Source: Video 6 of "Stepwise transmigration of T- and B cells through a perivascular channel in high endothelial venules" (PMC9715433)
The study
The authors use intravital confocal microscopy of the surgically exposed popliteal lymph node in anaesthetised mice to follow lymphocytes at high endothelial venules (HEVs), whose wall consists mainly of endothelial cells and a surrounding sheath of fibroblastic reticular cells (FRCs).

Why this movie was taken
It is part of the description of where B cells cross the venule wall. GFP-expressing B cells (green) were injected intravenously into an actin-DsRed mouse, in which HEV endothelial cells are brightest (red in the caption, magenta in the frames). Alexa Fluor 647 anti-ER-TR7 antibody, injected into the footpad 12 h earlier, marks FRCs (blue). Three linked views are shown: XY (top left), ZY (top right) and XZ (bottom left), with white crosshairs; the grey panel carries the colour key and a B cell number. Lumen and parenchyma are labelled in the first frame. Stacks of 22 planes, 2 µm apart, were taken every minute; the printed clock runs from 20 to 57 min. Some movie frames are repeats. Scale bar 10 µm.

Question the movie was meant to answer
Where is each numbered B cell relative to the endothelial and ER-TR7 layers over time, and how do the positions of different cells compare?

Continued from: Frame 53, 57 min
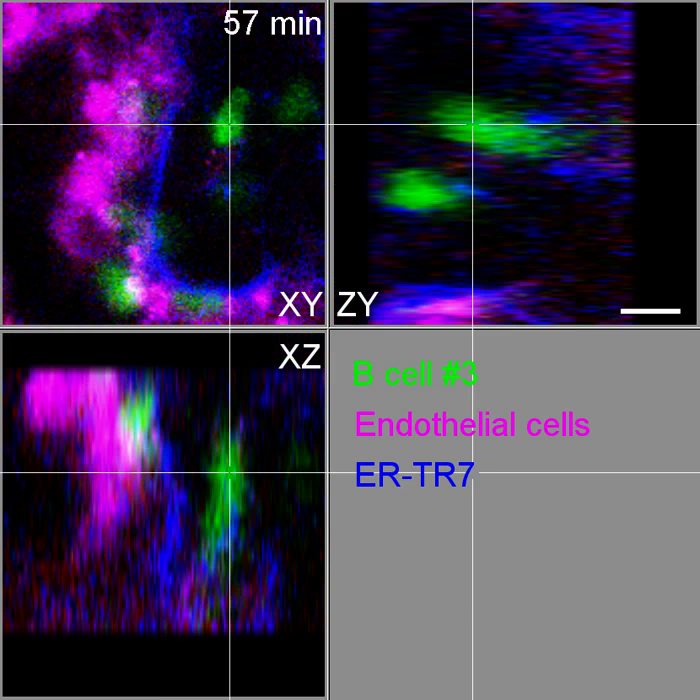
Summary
A lymph node admits B cells from blood through a two-layered venule wall, and this movie follows the second step, passage through the FRC sheath. None of the three numbered cells is seen entering from the lumen; each starts between the DsRed-bright endothelium and ER-TR7, about 8–11 µm from the labelled exit. B cell #1 crawled beneath the sheath at 20–22 min, formed a waist in a break in the ER-TR7 line at 23 min, was mostly through by 24 min and was detached by 25 min. B cell #2 crawled to the labelled site from 26 min, was probably mid-passage at 29 min, outside by 30–31 min and detached by 33 min. B cell #3 pressed against the sheath at 50–52 min, was probably crossing at 53 min, was outside at 54 min and then migrated through parenchyma until 57 min. Other B cells remained within the wall, one of them at nearly the same place from 20 to 31 min. Actin-driven protrusion and myosin contraction probably power the squeeze, but neither was imaged.

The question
Largely answered for these three cells. All moved from between the endothelium and ER-TR7, through the ER-TR7 layer, into parenchyma. Sequential positions show this best: #1 at 20, 23, 24 and 25 min; #2 at 26, 29, 31 and 33 min; #3 at 50, 52, 53 and 54 min. All three left at the site labelled "Hot spot" over about half an hour. Once the small shift of the wall between frames is allowed for, the crossing points at 23, 29 and 53 min agree to about 1 µm in the image plane and 2 µm in depth. They also came from different places: #1 along the vessel at similar depth, #2 mainly from shallower, and #3 from shallower and from the opposite side along the vessel. Converging on one point from different starts supports a shared exit through the sheath. The movie does not show where they crossed the endothelium. Axial blur, one-minute sampling and the authors' choice of cells limit how precisely and how generally this holds.

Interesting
1. Each numbered cell was beneath the sheath for at least two minutes, but tracking starts only three frames before each passage, so the true wait is unknown; a neighbour stayed eleven minutes or more. Visible passage took one or two minutes, at similar speed to crawling beneath the sheath. Finding or reaching a permissive site may therefore limit the rate more than squeezing through. Lymphocytes elsewhere also stay many minutes in pockets outside the venule endothelium (PMC6581778). Moderately sure; time many unselected cells from endothelial crossing to exit, with faster imaging.

2. The shared exit lay at a break or end of the ER-TR7 signal, which looked more continuous in some later sections. The gap may persist, or FRCs may reopen it. Unsure, because section depth changed and antibody labelling may be uneven. Image labelled FRCs and basement membrane before, during and after crossings, and map exits against gaps.

3. After exit, #1 and #2 headed deeper and #3 shallower, and ER-TR7 strands lay beside all three. FRC fibres may guide different onward routes. Behind #3, GFP reached about 30 µm in depth at 56 min and shortened to about 22 µm by 57 min, as a trailing process would, though a second cell is possible. Low confidence; use sparse membrane labelling with reporter-labelled FRCs and test for contact above chance.

